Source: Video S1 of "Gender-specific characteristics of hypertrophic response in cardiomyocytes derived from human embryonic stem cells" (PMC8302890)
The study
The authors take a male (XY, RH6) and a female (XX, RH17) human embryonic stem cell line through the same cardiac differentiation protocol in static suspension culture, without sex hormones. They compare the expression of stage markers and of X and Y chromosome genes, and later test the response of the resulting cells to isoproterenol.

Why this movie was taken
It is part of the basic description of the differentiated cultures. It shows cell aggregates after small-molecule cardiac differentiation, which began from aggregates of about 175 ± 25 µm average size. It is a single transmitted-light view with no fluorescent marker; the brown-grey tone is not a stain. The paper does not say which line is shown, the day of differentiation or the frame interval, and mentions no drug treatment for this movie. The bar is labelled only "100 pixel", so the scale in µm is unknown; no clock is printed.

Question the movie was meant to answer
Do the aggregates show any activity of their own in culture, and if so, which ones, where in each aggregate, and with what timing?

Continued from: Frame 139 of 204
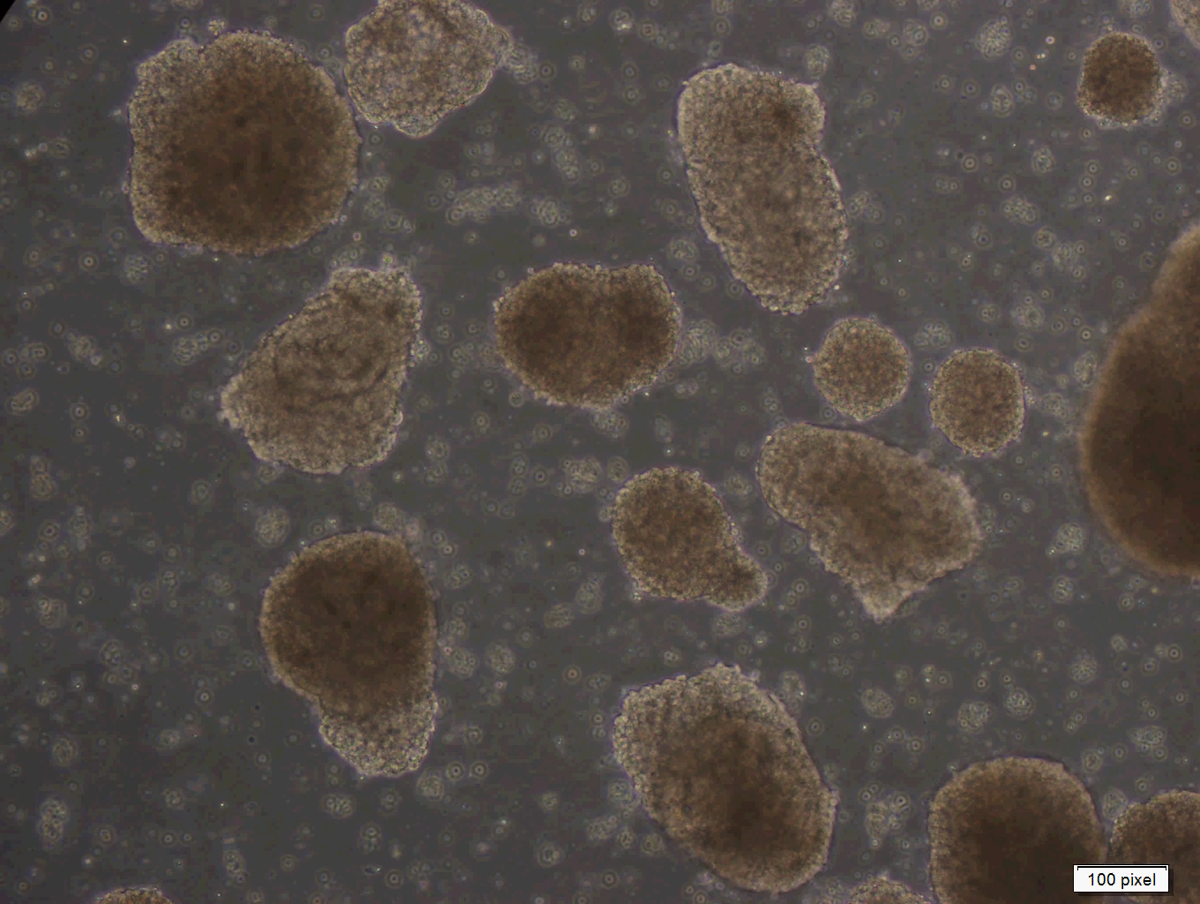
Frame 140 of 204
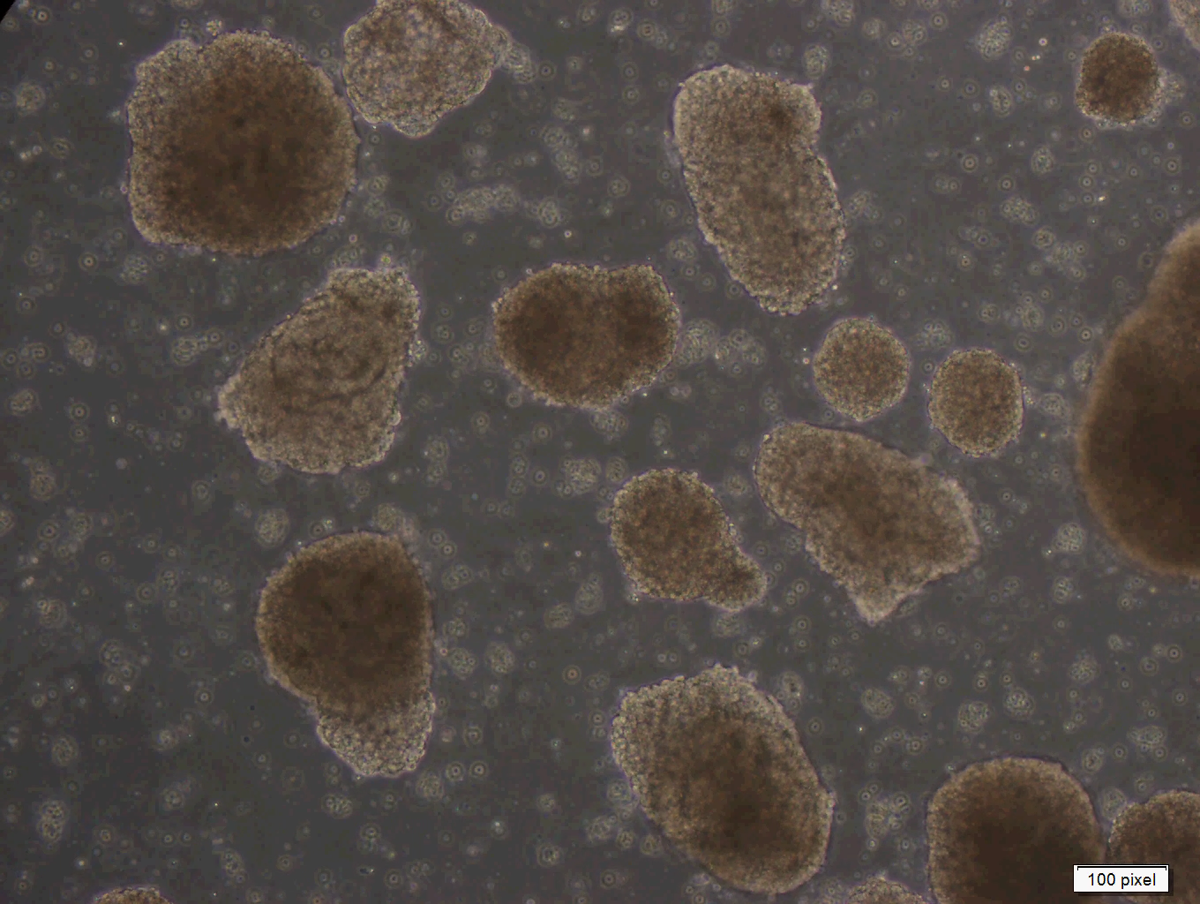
The angular aggregate completes the contraction it began at frame 139. Its pointed corner is thrust away from the broad flank and extends slightly, while the corner broadens and the notch beside it opens, to the fullest extent it reaches in this beat. Cross-bridges are probably still pulling as calcium peaks in its cardiomyocytes, squeezing the soft corner outward.

The folded aggregate stays relaxed, its tapered corner, lower margin and folds shifting only with the shared movement. The angular beat therefore runs without a matching change there, again favouring separate pacing. The oval, elongated and pale-lobed aggregates are also between beats.

Nearly all the loosely resting aggregates, including the knobbed one, slip back together from their lurch at frame 139, without deforming, while settled cells stay put. This shared movement therefore reflects fluid or the dish shifting loosely held tissue, and exaggerates how far the angular corner appears to swing in this one frame.

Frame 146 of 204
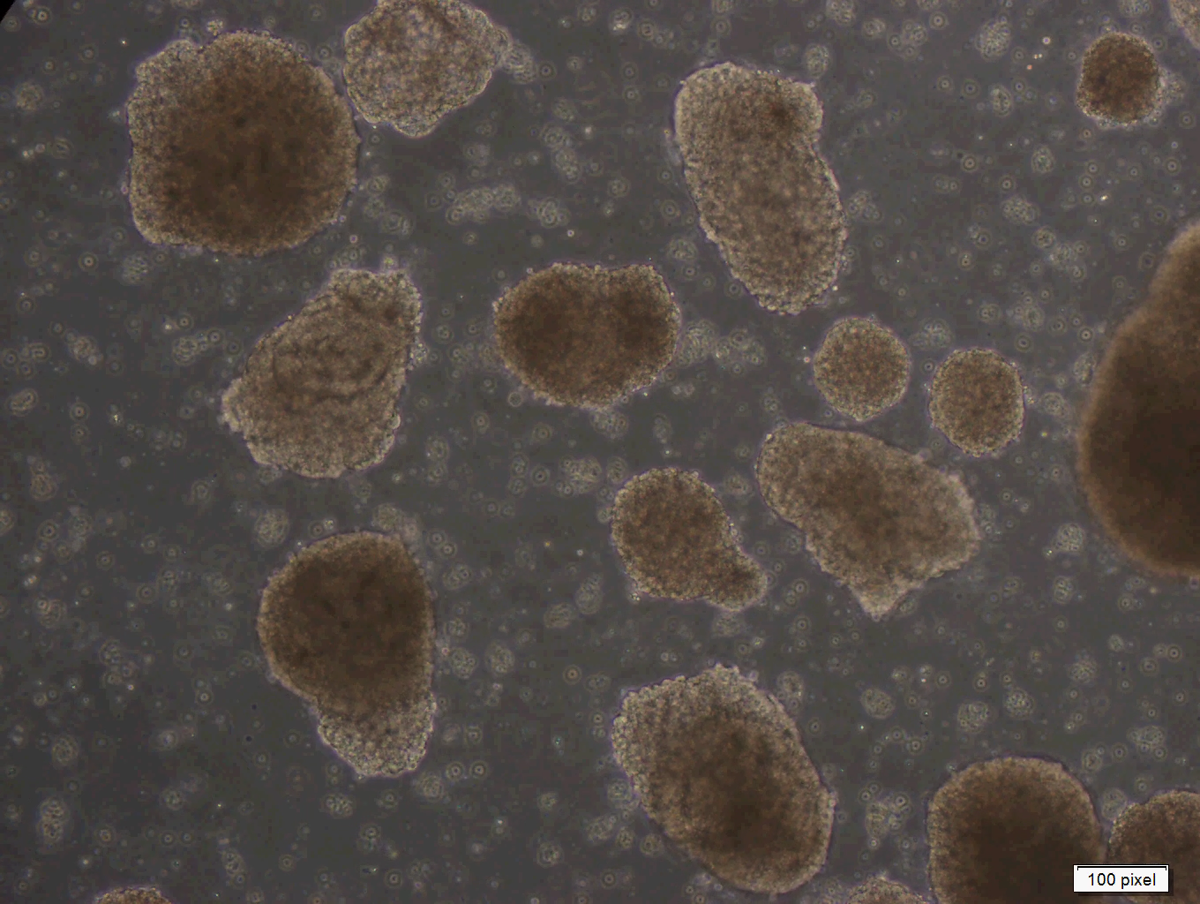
The folded aggregate fires again after its rest. It keeps its relaxed shape until about frame 143; then, mostly over the next two frames, its lower margin bulges outward and its tapered corner draws inward, and it stays contracted through frame 146 with its folds sharply drawn. This is the same rest followed by fast tightening as before, as expected if pacemaker depolarisation builds slowly and then triggers calcium release across the coupled cardiomyocytes.

The angular aggregate relaxes meanwhile. Its pointed corner settles back toward the broad flank from the peak at frame 140 and is at rest by 143, so at 146 the two are in opposite phases.

The oval aggregate beats near 142 and is at rest again by 146. The elongated one fires near 145 after its longest recent pause, about 11 frames, and the dense aggregate with the pale lobe flexes near 141, turning slightly while its lobe bends against the core. Their timings match neither each other nor the folded one, except that the elongated and folded aggregates happen to fire within a frame. The spheres keep their shape.

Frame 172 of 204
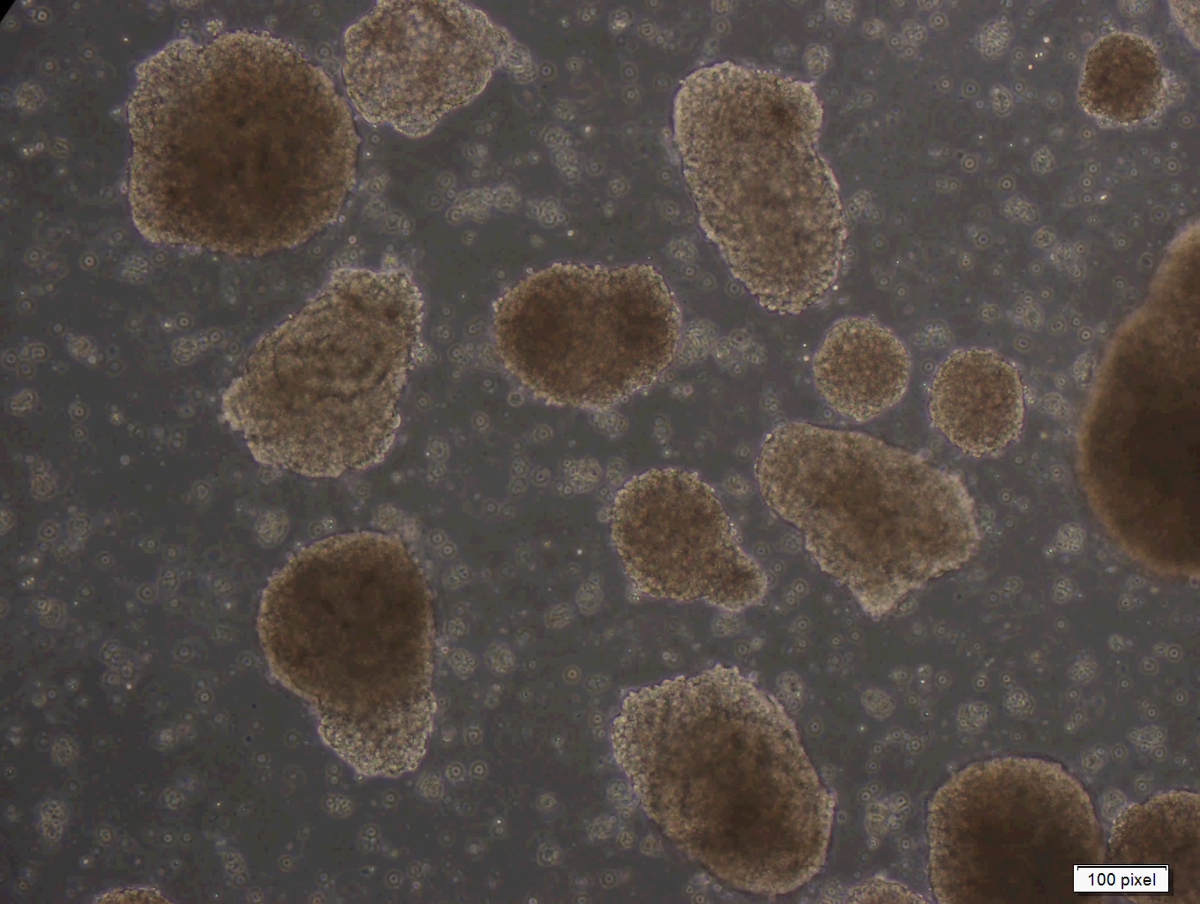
The elongated aggregate changes rhythm, the main event here. After its beat at 145 it fires near frames 149, 154, 158, 162, 167 and 171, every 4 or 5 frames, without the 10-frame gaps that used to separate many of its beats. It has little time to settle back between them, so each stroke is shallower. Perhaps impulses that earlier failed are now all getting through, or its pacemaker has sped up; motion alone cannot tell.

The folded aggregate contracts near 154, 163 and 172, relaxing fully between, and is freshly contracted at 172. The angular aggregate contracts near 147, 155 and 164 and rests from 168, its pointed corner going out quickly and easing back each time. The two come within a frame of each other at 155 and 164, but at 172 the angular one is at rest, so the near match does not last.

The oval aggregate contracts near 152, 160 and 169, and the dense one with the pale lobe near 148, 156, 163 and 170, still about every seven frames. The spheres and the knobbed aggregate keep their shapes.

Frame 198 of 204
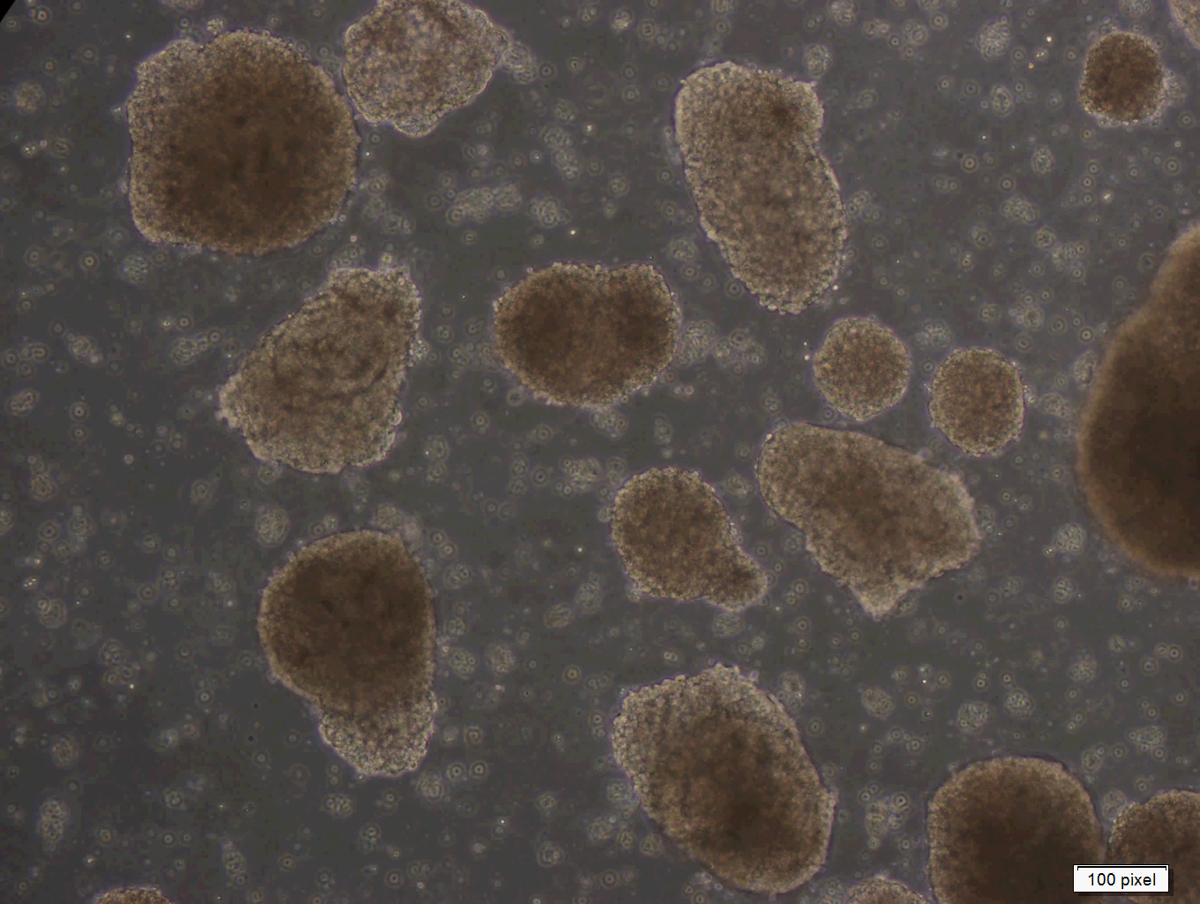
The folded aggregate briefly speeds up. It fires near frames 177, 184 and 191, gaps of only 5 and 7 frames instead of its usual 8 to 12, then rests from about 195 and is relaxed at 198. The beat at 177, after the shortest gap, is the shallowest, its lower margin bulging little more than half as far as usual, and the next beats regain depth. The tissue had not fully relaxed or refilled its calcium stores, perhaps; weaker contraction at higher rates has been reported for stem cell-derived cardiomyocytes [PMC7511828]. Its return to the familiar resting shape rules out lasting contracture.

The angular aggregate keeps its steadier pace, contracting near 173, 182 and 192, and is at rest at 198. The oval one contracts near 176, 185 and 191.

The elongated aggregate fires near 176, pauses for 10 frames, and fires again near 186, 191 and 196, so its dropped-beat pattern reappears. The dense aggregate with the pale lobe flexes near 177, 184, 191 and 198, still every seven frames. The spheres and the knobbed aggregate show only rocking.

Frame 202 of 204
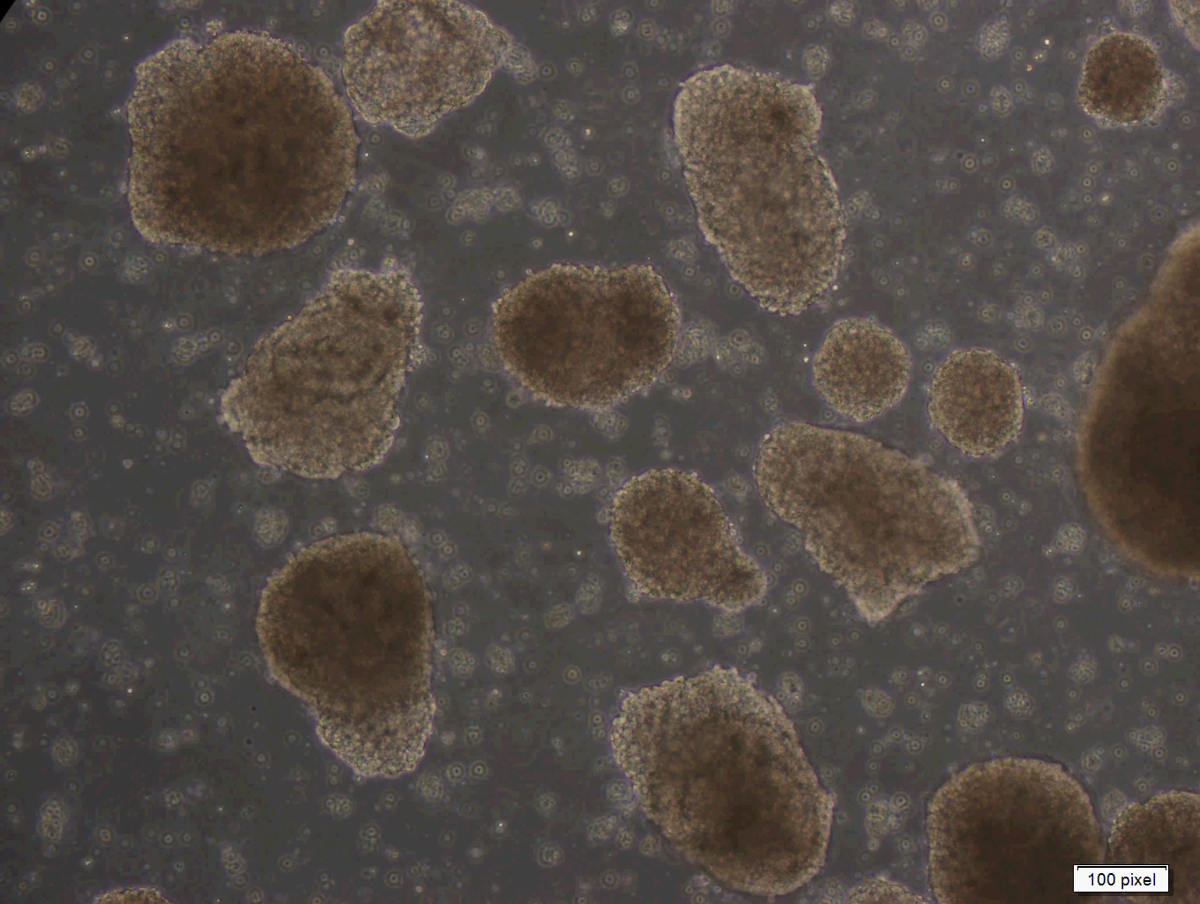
The folded and angular aggregates contract together this time. The folded one rests until about frame 200, then fires at 201: its tapered corner draws inward and slides toward the lower margin, which bulges outward to its usual depth after the smaller beats before, and the folds sharpen and hold at 202. The longer rest, about 10 frames between beats, probably let calcium stores refill. The angular one fires in the same frame, its pointed corner thrust outward and away from the broad flank and reaching its fullest extent at 202.

This close coincidence is the kind expected now and then from two independent rhythms of similar rate; in most earlier beats they have been several frames apart, with either one leading.

The oval aggregate fires one frame ahead, near 200, and is already easing back at 202. The elongated aggregate and the dense one with the pale lobe relax from the beats they began before 199, so not every tissue joins in. The spheres and the knobbed aggregate only rock slightly.

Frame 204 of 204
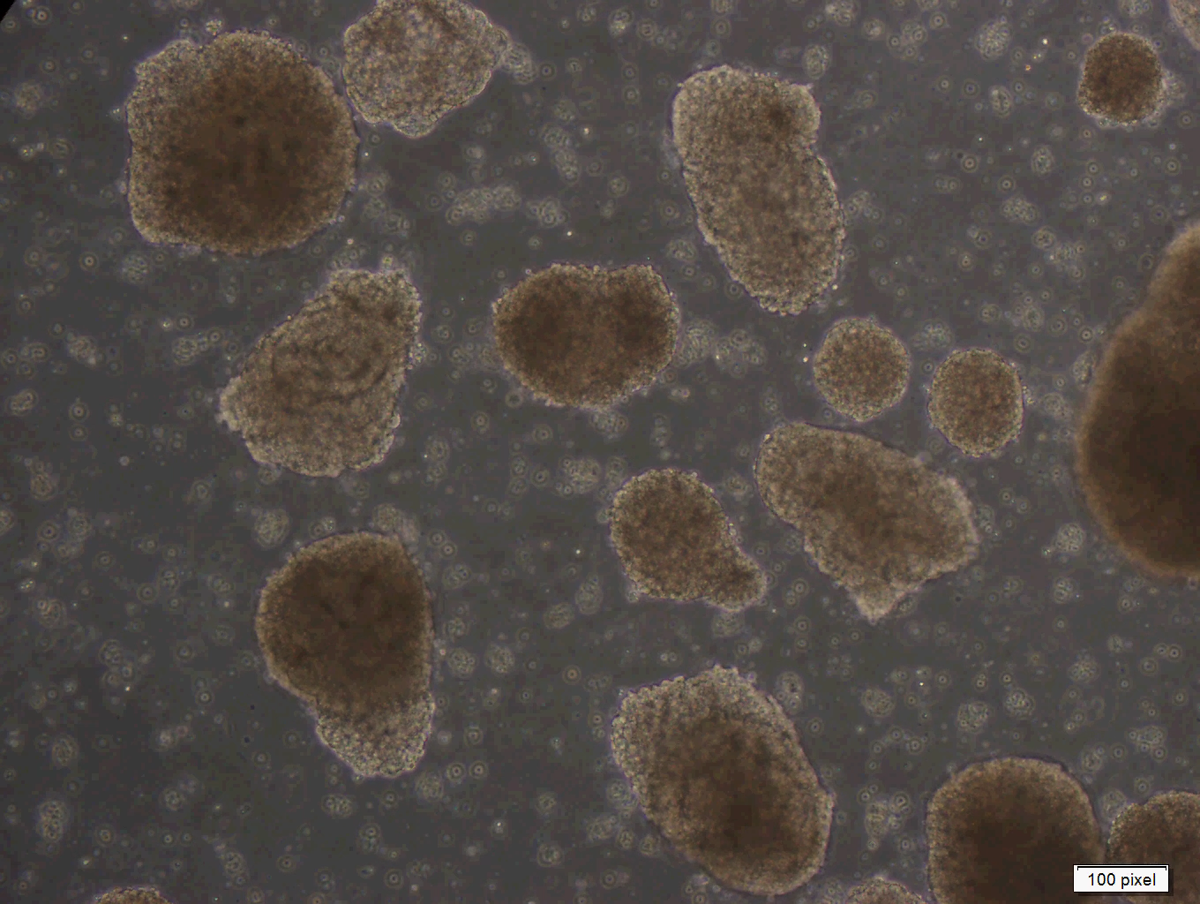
The folded and angular aggregates relax together as the movie ends. The folded one's lower margin rises and its tapered corner edges out, more than halfway back to rest by frame 204, and the angular one's pointed corner eases back by a similar fraction. Calcium is probably being cleared in both. The oval one is nearly at rest, the elongated one and the dense one with the pale lobe are between beats, and the spheres and knobbed aggregate keep their shapes.

Across the movie, then, five aggregates show repeated fast deformation and slower recoil: about 22 beats in the folded one, 24 in the angular, 23 in the oval, 28 in the elongated and about 28 in the pale-lobed one. A sixth, the large round aggregate, flexes only at its pale flank. Their rates differ and their phases wander, which favours a separate pacemaker in each. The imaging does not locate the muscle or pacemaker cells, and without a frame interval the rates are only relative. Stillness elsewhere does not exclude cardiomyocytes that are quiescent, sparse or buried in thick tissue.

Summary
These free-floating human stem cell aggregates were steered toward the heart lineage. In other work, immature cardiomyocytes depolarise spontaneously; calcium release shortens their sarcomeres and gap junctions spread the impulse, so a coupled aggregate beats without nerves or hormones. This movie shows the movement, not the calcium or voltage.

Beating runs from the first frames to the last. Each beat deforms an aggregate within one or two frames and recoils over the next two to four. The folded aggregate contracts about 22 times, its tapered corner drawn in and its lower margin bulging by about 2% of its length; the angular one 24 times, its pointed corner thrust outward. The large oval aggregate (about 23 beats), the elongated one (28) and the dense one with a pale lobe (about 28) beat more faintly. From about frame 145 to 176 the elongated one speeds up, and near 172 to 191 the folded one does so briefly, with smaller beats. Every active aggregate returns to the same resting shape, so the motion is reversible beating, not remodelling.

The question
Yes: five aggregates show activity of their own, and a sixth, the large round one, flexes slightly at its pale flank. Movement is clearest at the folded aggregate's tapered corner and lower margin, the angular one's pointed corner, both ends of the elongated one, the dense body of the oval one, and the junction of core and pale lobe, though passive tissue may be dragged there. Average spacing is about 9 frames in the folded, angular and oval aggregates, 7 in the pale-lobed one, 7 but very uneven in the elongated one, and 5 to 6 at the large aggregate's flank. Each keeps its own time: folded and angular beats are opposed near 93 and 146 but coincide near 115, 124 and 201, with no consistent leader. That favours separate pacemakers. One pair, the angular and elongated aggregates, shows a weak preferred timing that may be chance or mechanical. The spheres and the knobbed and two-lobed dense aggregates show only a rapid rocking shared by loosely resting tissue. The very large bodies at the edges of the view cannot be judged. Rates in beats per minute remain unknown because the frame interval is not given, and stillness does not exclude cardiomyocytes.

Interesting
First, the elongated aggregate's beats come 4 to 6 or 9 to 12 frames apart, with nothing between. Its pacemaker may fire steadily while some impulses fail to spread, as in a two-to-one block, or it may fire in bursts. I am confident of the pattern, not the cause; voltage or calcium imaging of the whole aggregate would show whether an impulse occurs in the skipped slots.

Second, the folded aggregate's beats shrink when they come close together, to little more than half depth after a 5-frame gap, and recover with longer rests. Incomplete relaxation or store refilling would explain it, and weaker contraction at higher rates has been reported for stem cell-derived cardiomyocytes [PMC7511828]. Confidence is moderate, since only a few beats are close; electrical pacing at set intervals with calcium imaging would test it.

Third, some margins move outward while the tissue contracts: the folded one's lower margin, the angular one's corner, and the elongated one, which lengthens by about 1%. A local or deep muscle patch is probably deforming softer tissue. I am confident of the deformation, not of the muscle's location; motion tracking followed by troponin T and stromal marker staining of the same aggregates could map it.

